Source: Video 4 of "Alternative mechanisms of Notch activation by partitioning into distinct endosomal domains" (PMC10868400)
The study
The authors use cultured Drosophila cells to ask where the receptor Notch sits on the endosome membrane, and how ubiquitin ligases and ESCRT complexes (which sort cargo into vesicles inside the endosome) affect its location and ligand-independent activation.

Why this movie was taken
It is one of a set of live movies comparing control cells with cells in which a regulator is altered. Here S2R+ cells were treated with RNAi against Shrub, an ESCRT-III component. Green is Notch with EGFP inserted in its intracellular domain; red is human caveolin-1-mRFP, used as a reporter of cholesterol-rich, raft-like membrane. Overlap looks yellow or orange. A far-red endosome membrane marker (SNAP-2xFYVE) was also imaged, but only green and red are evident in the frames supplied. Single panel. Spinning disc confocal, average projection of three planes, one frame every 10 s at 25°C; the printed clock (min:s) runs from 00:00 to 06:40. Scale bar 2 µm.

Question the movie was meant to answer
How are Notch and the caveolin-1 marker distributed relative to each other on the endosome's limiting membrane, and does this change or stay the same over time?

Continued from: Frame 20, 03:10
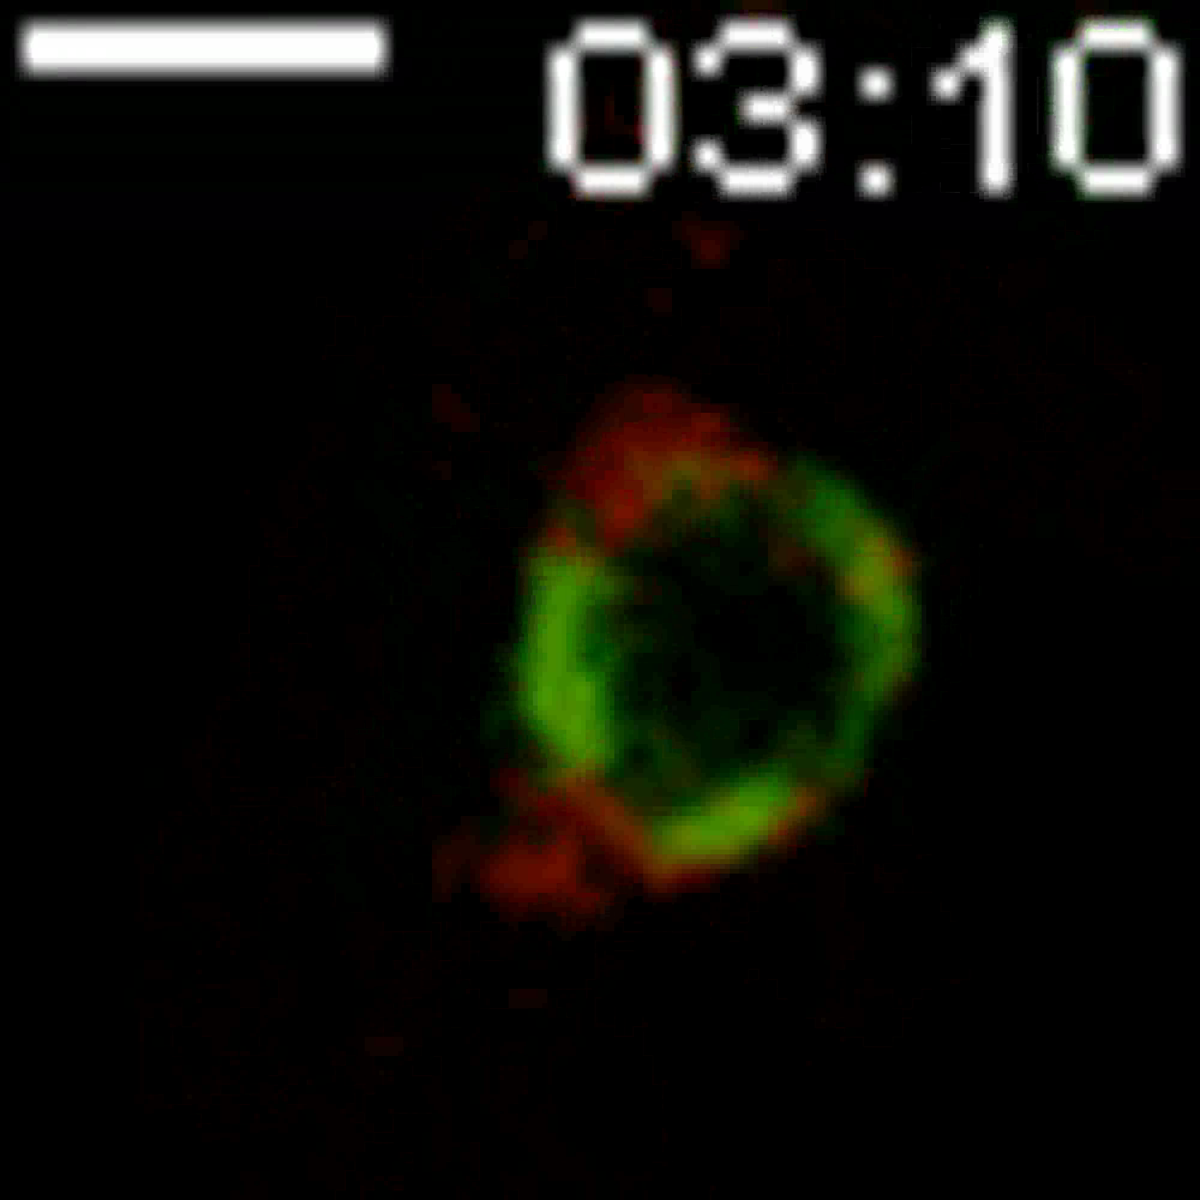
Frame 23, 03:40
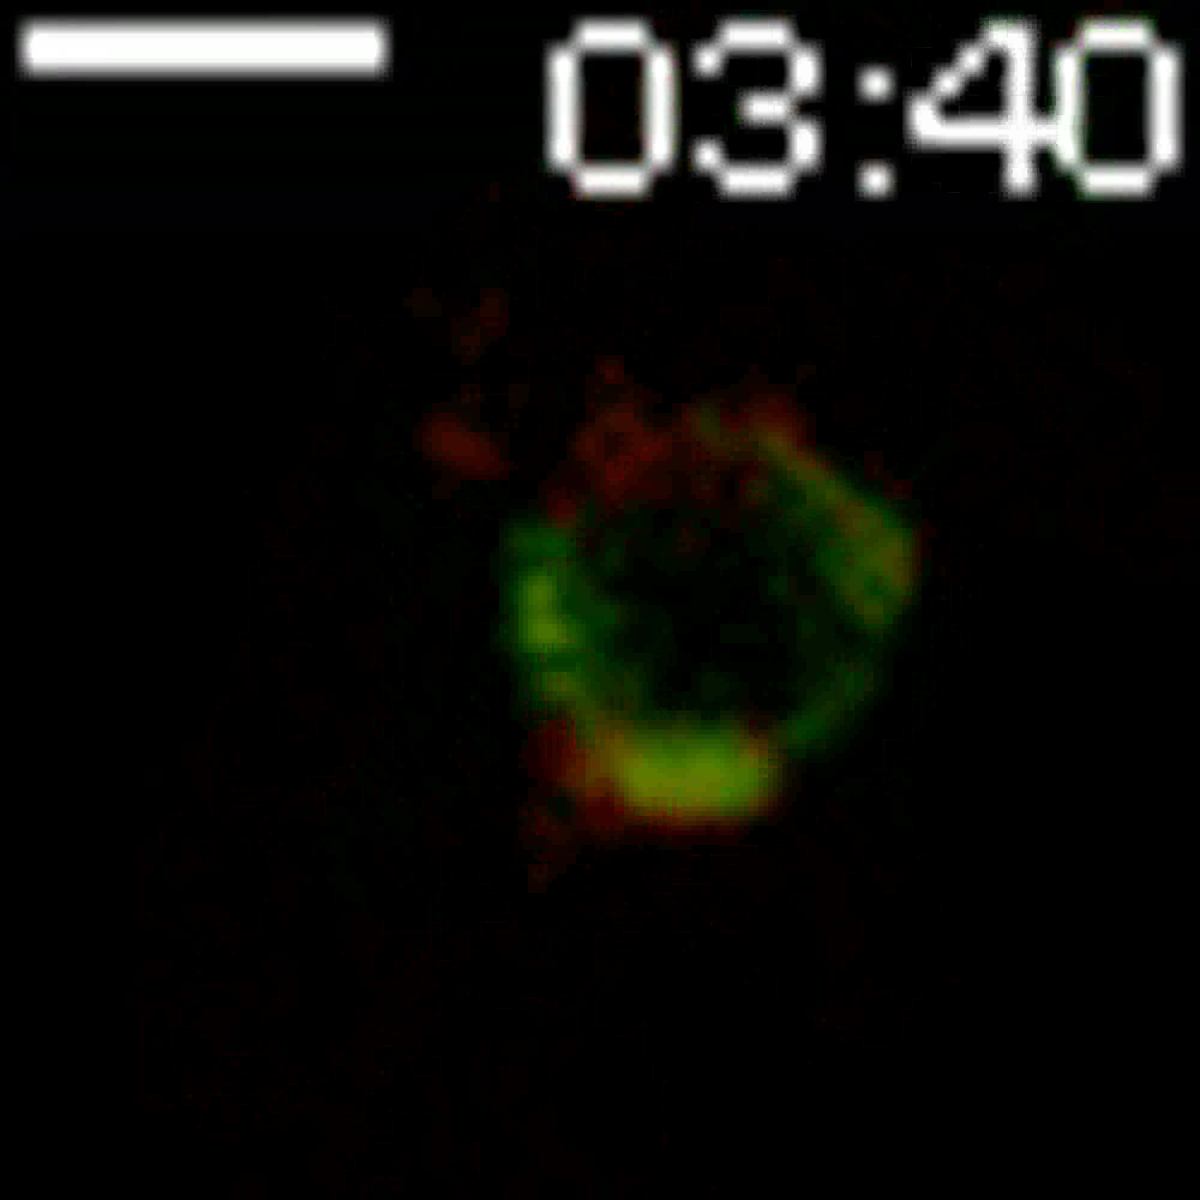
Notch's brightest domain becomes the band across the contact from the former crescent, mainly because the crescent fades. The crescent contracts within 10 s, then loses about half its Notch signal and breaks into patches. The band thickens but gains only about a sixth, far less than the crescent loses, and total Notch and caveolin-1 signals both drop by about a third in 30 s. Lateral transfer could supply the band, but tilt or a focus shift that takes the crescent out of the imaged planes explains most of the apparent switch.

The new domain is mixed rather than segregated. Caveolin-1 first overlaps Notch at the crescent's base and along the band's outer edge, then through most of the band, as the neighbour shrinks to a faint remnant. Caveolin-1 may be entering from that neighbour, but it could equally have left focus. The sharp alternation at 03:00 was therefore transient, and the contact is at best a leaky boundary; Notch can cluster in either membrane environment.

The cap's dome flattens and fragments over 30 s. A separate caveolin-1-positive, Notch-poor structure appears nearby, but its origin is unresolved. The lumen remains weakly labelled.

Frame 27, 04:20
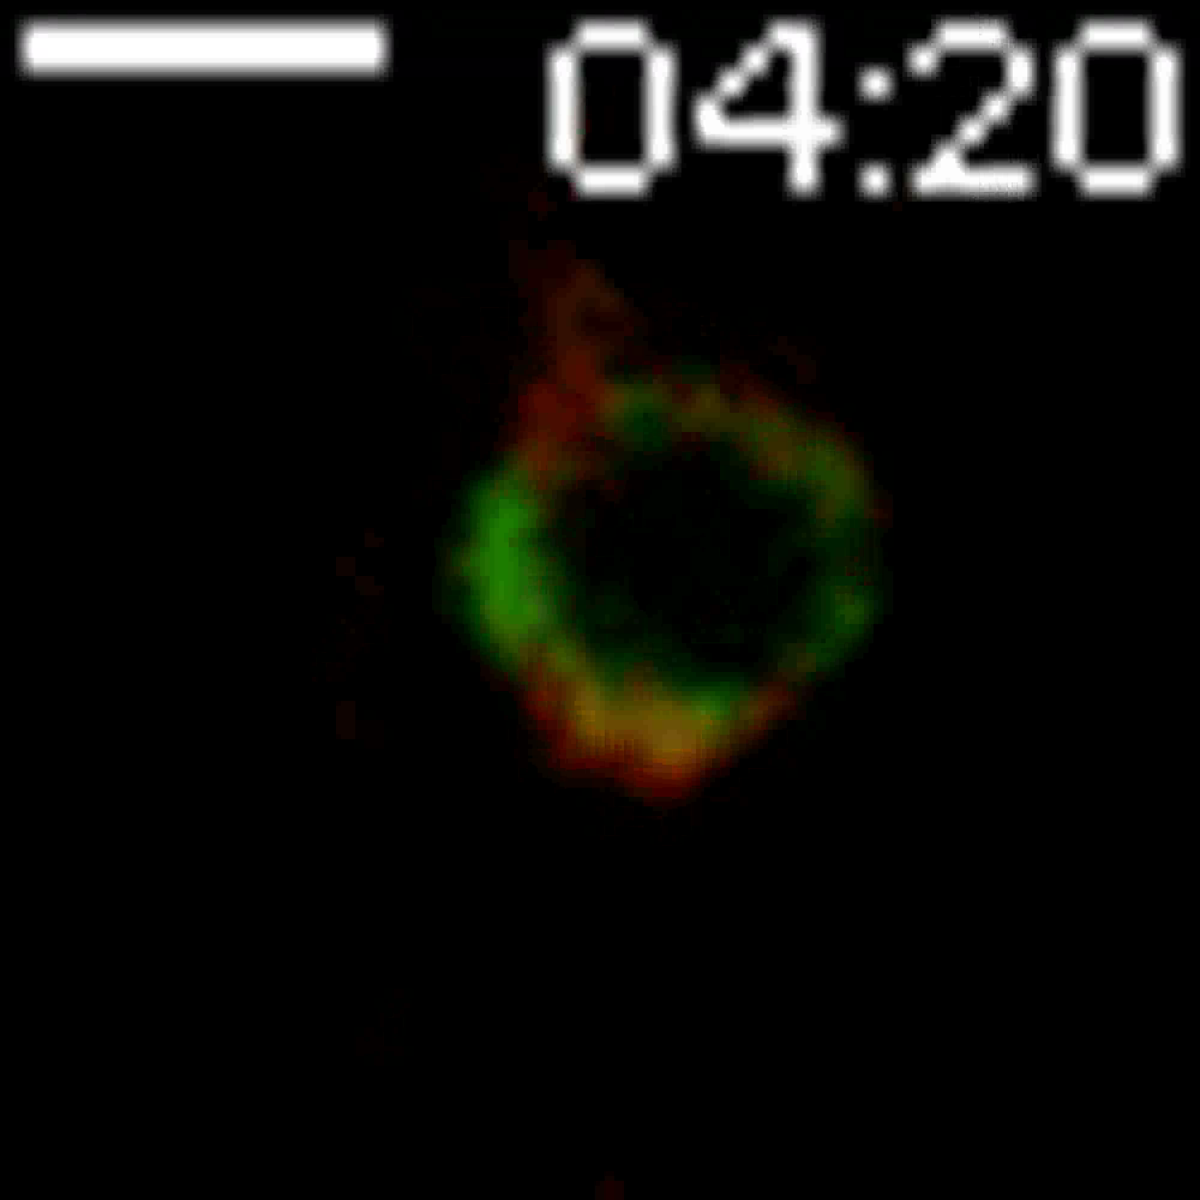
Notch again dominates the crescent's side of the contact within 10 s: a dense, caveolin-1-poor crescent reappears and holds its place for 30 s. Total Notch and caveolin-1 also rise together in those 10 s, which bleaching or lateral movement cannot do, while the band itself hardly changes. The crescent had therefore probably tilted or moved out of focus rather than emptied across the contact. Its repeated recovery at one site suggests a lasting local preference, such as a coat or lipid environment.

Across the contact, caveolin-1 builds through the mixed band and outside it until 04:00, leaving Notch mostly along the inner edge, then eases by 04:20 as Notch there also falls. Caveolin-1's return weakens my idea that the shrinking neighbour was emptying into the band; it had probably left focus.

At the cap, caveolin-1 thickens outside the rim over 20 s, thins onto it, then gathers beside the crescent into a tapered projection about 1 µm long. Notch stays largely out of it, while a thin mixed arc fills most of the rim the cap had covered. A tubule pulled by a motor is plausible, but a docked carrier is not excluded, and no scission is seen. The lumen remains weakly labelled.

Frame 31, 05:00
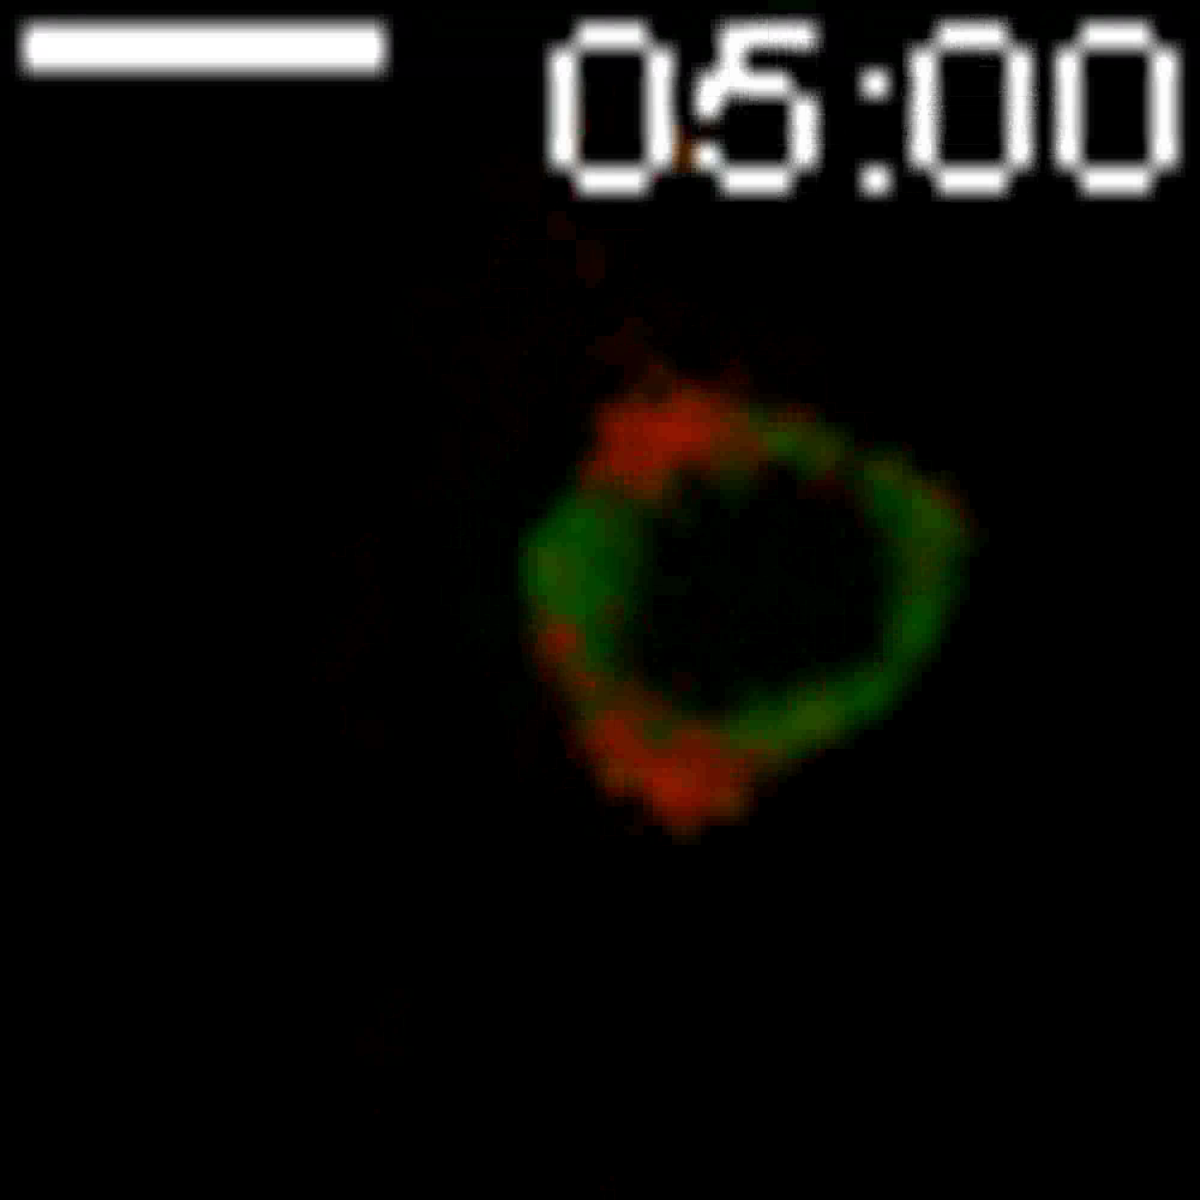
Notch and caveolin-1 sort into one of the clearest segregated patterns so far: two dense, Notch-poor caveolin-1 domains, at the cap and at the contact, separate the Notch crescent from a long Notch arc on the other side. At the contact, the mixed band resolves within 10 s, with caveolin-1 gathering outside and Notch remaining along the inner edge and flank. At the cap, thin caveolin-1 signal condenses abruptly between 04:40 and 04:50, beside a Notch-poor break that Notch later partly bridges. Domain coalescence driven by line tension is plausible, though docked membrane or tilt could contribute.

The tapered projection is gone by 04:30, leaving a faint, Notch-poor structure separated from the rim. Tubule scission would explain this, but so would retraction with a passing carrier.

The crescent keeps its place while compacting, then dims and broadens as the endosome shifts about 0.4 µm; focus may contribute. The lumen remains weakly labelled.

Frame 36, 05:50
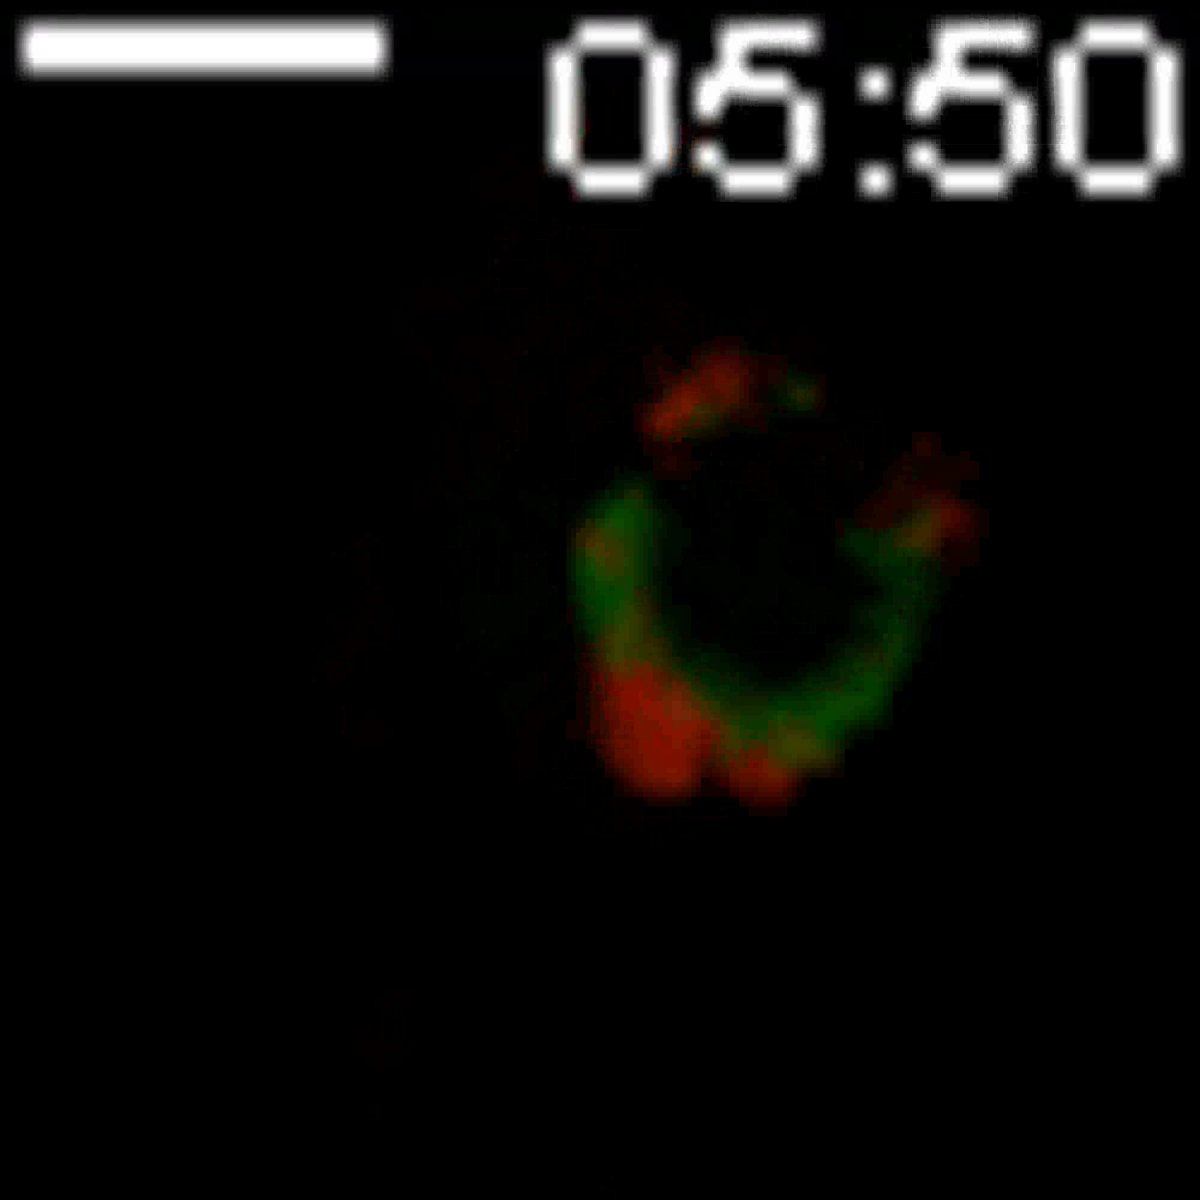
Notch signal falls and then remains mainly in a U-shaped domain away from the cap. The Notch arc is still nearly closed at 05:30. By 05:40 it opens beside the cap, where sparse caveolin-1 appears, and 10 s later gaps flank the cap on both sides. Notch drops by about 40% overall between 05:20 and 05:40, in the crescent as well as near the cap, too fast for the earlier gradual bleaching. Part of the opening is therefore probably membrane tilting or leaving the imaged planes rather than Notch withdrawing. The vesicle is presumably still intact in the gaps; the endosome-membrane marker would tell. At the arc's free end, caveolin-1 gathers outside while Notch bends inward, perhaps over a small fold.

The cap loses caveolin-1 mainly between 05:10 and 05:20, and a mixed band briefly forms beside it. The crescent compacts at 05:20, then loosens and mixes toward the contact within 10 s, so the clear sorting at 05:00, which lasted until 05:20, gives way to partial mixing. At the contact, the broad caveolin-1 band persists, then rounds abruptly at 05:50 into a large outer dome and a smaller one, with Notch along the inner rim. Coalescence, budding or docked compartments are possible; no scission is seen. The lumen remains weakly labelled.

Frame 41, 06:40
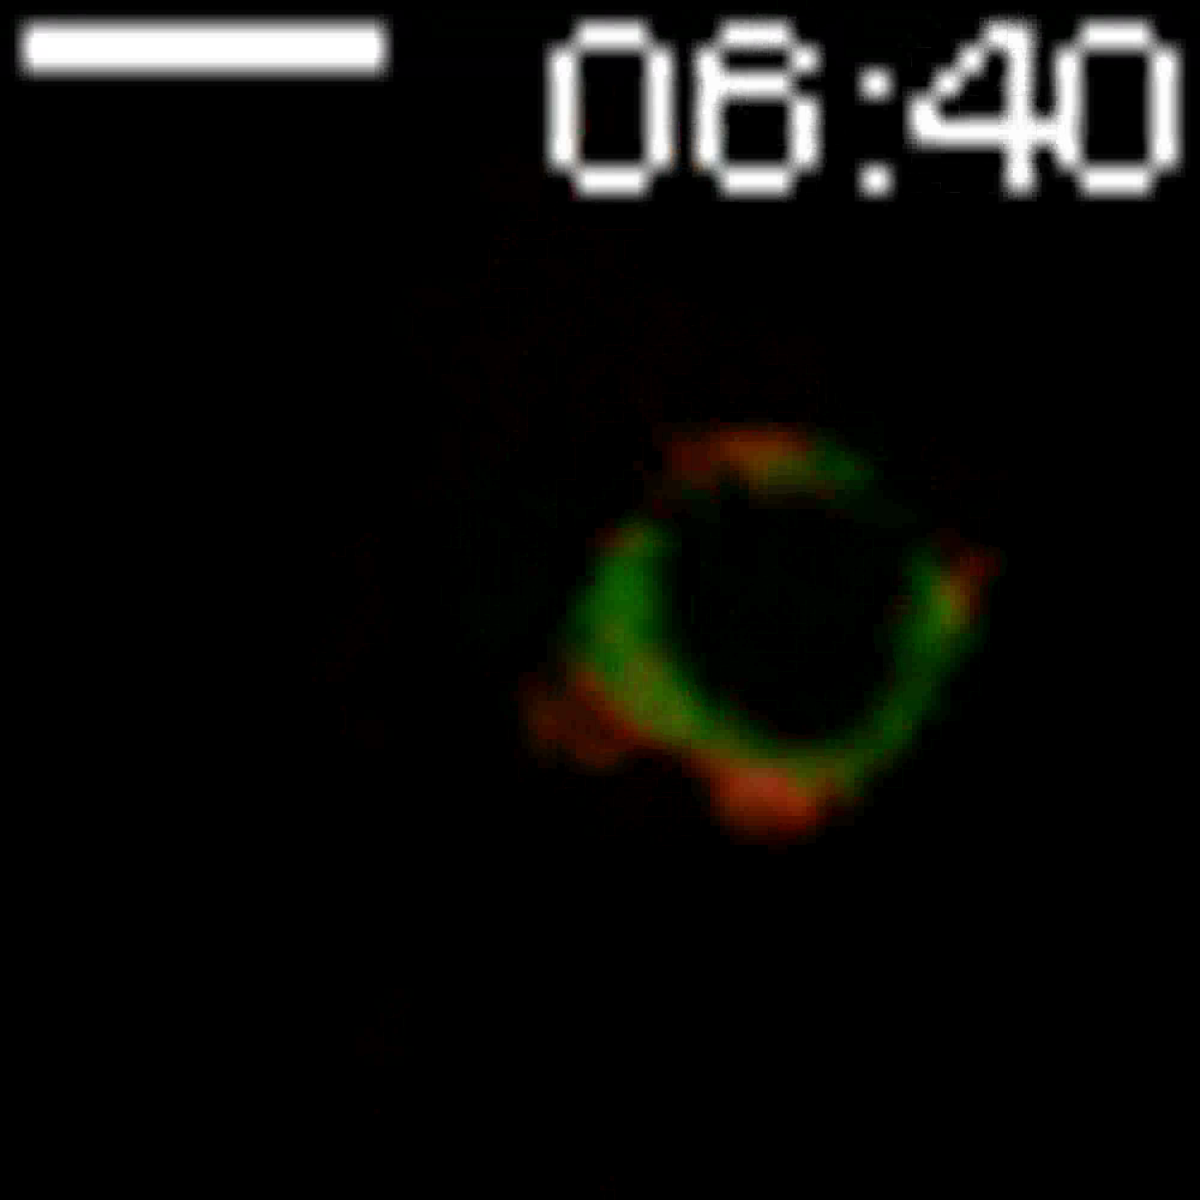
Notch again traces most of the limiting membrane within 20 s. By 06:10 weak signal links the cap to both flanks, and rim Notch, which had fallen sharply by 05:40, regains nearly its 05:20 level by the end. Bleached receptor cannot recover, so the gaps were probably mainly tilted or out-of-focus membrane around an intact vesicle. They partly reopen by 06:40. The crescent brightens at 06:20 in its usual place, again supporting a local preference for Notch clustering.

At the contact, caveolin-1's large dome is short-lived: it mixes with Notch at 06:00, then spreads into a band nearly 2 µm long that extends past the rim at 06:20. That weakens budding as an explanation. By 06:30 the band divides into two outer lobes, while Notch soon runs continuously along the inner rim. An adherent compartment deforming or splitting is plausible, but scission is not resolved.

Over 6 min 40 s, both proteins stay mainly on the limiting membrane. In the study's control movie, caveolin-1 instead fills the lumen, which suits blocked intralumenal-vesicle formation here, though one endosome each and possible differences in projected depth limit the comparison. Control Notch is already weak in the lumen, so a Notch-poor lumen alone says little. Notch remains only partly segregated from caveolin-1, with boundaries shifting within tens of seconds.

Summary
Notch reaching endosomes is normally packed into intralumenal vesicles by ESCRT complexes, with Shrub/ESCRT-III completing scission. In this Shrub-depleted cell, Notch and caveolin-1 both lie mainly on the limiting membrane throughout, with a weakly labelled lumen. In the study's control movie caveolin-1 fills the lumen, which suits blocked internalisation here; Notch is weak in the lumen in both. Notch left on the membrane keeps its intracellular domain facing the cytosol and can be activated without ligand (PMC8961608).

One dense Notch domain persists for the whole movie. It migrates slowly round the rim, about 70° (1.2 µm) in 5 min, while the caveolin-1 cap drifts the other way, so rigid in-plane rotation cannot explain it. Notch starts as a long arc (00:00), compacts (00:40), spreads into a near-continuous ring (01:20) and clusters again (02:00, tightest 02:20). The apparent switch across the contact (03:40) and the gaps at 05:50 coincide with reversible losses of Notch signal, so tilt or focus probably explains much of both. Caveolin-1 gathers repeatedly at the cap and the contact, often outside the Notch-bearing rim. Rim caveolin-1 fades about fourfold and Notch about 2.4-fold, so only distributions within a frame are reliable.

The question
Notch and caveolin-1 share the limiting membrane but their relation changes. They start broadly co-distributed (rim correlation about 0.6, mean 0.4 over the first 90 s), with Notch concentrated in one arc. Sorting appears briefly at 03:00 and is clearest from 04:30 to 05:20 (mean −0.4, lowest at 05:00), when a Notch crescent and arc alternate with caveolin-1 domains. It then partly reverses; at 06:40 Notch lines the inner rim with caveolin-1 in outer lobes and overlap at the cap. Overlap is also clear beneath the cap at 00:50 and in the contact band at 03:40–04:10. Thus the detailed pattern changes within 10–30 s, while the Notch domain and the two caveolin-1 sites last minutes.

Among the companion movies, the control's Notch patches carry caveolin-1 and travel together round the rim at first; Tsg101 depletion keeps the two tightly matched (above 0.9 in sampled frames), and Vps4EQ gives weak matching (0.1–0.3). Late-acting ESCRT loss therefore seems to loosen the pairing, but each movie shows one endosome. Domain movement itself is not specific to Shrub loss. Caveolin-1 outside the rim may belong to docked compartments; the endosome-membrane marker is needed.

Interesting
1. The densest Notch stays on one flank of the caveolin-1-rich contact in 38 of 41 frames. A persistent ESCRT-0/clathrin coat or a contact-favoured lipid environment could hold it. Loss of ESCRT-I, -II or -III, but not ESCRT-0, activates Notch ectopically, and cargo clustering has been proposed as a prerequisite (PMC3981749), so such a cluster could matter for signalling. Confidence is high for persistence, low for cause. Test: co-image Hrs and clathrin, photobleach the cluster, and co-deplete Hrs and Stam.

2. Caveolin-1 forms domes, projections and lobes outside the rim that appear and collapse within tens of seconds (03:10, 04:20, 05:50, 06:40). They could be protruding raft-like domains, recycling tubules, docked carriers or complexes of the overexpressed tagged protein, which can aggregate in mammalian cells (PMC4440517). Confidence is high that they change, low on identity. Test: fast volumetric imaging with the membrane marker and retromer or Rab11, then correlative electron microscopy.

3. Segregation rises and falls on a rim that carries both proteins throughout (03:00, 04:30–05:20, then partial remixing). Reversible clustering or line tension between lipid phases could drive it. Confidence is moderate that sorting changes, because within-frame correlation does not depend on uniform dimming, but clipping of faint signal and tilt could exaggerate it. Test: repeat in three dimensions with mild cholesterol depletion and ubiquitination-deficient Notch.

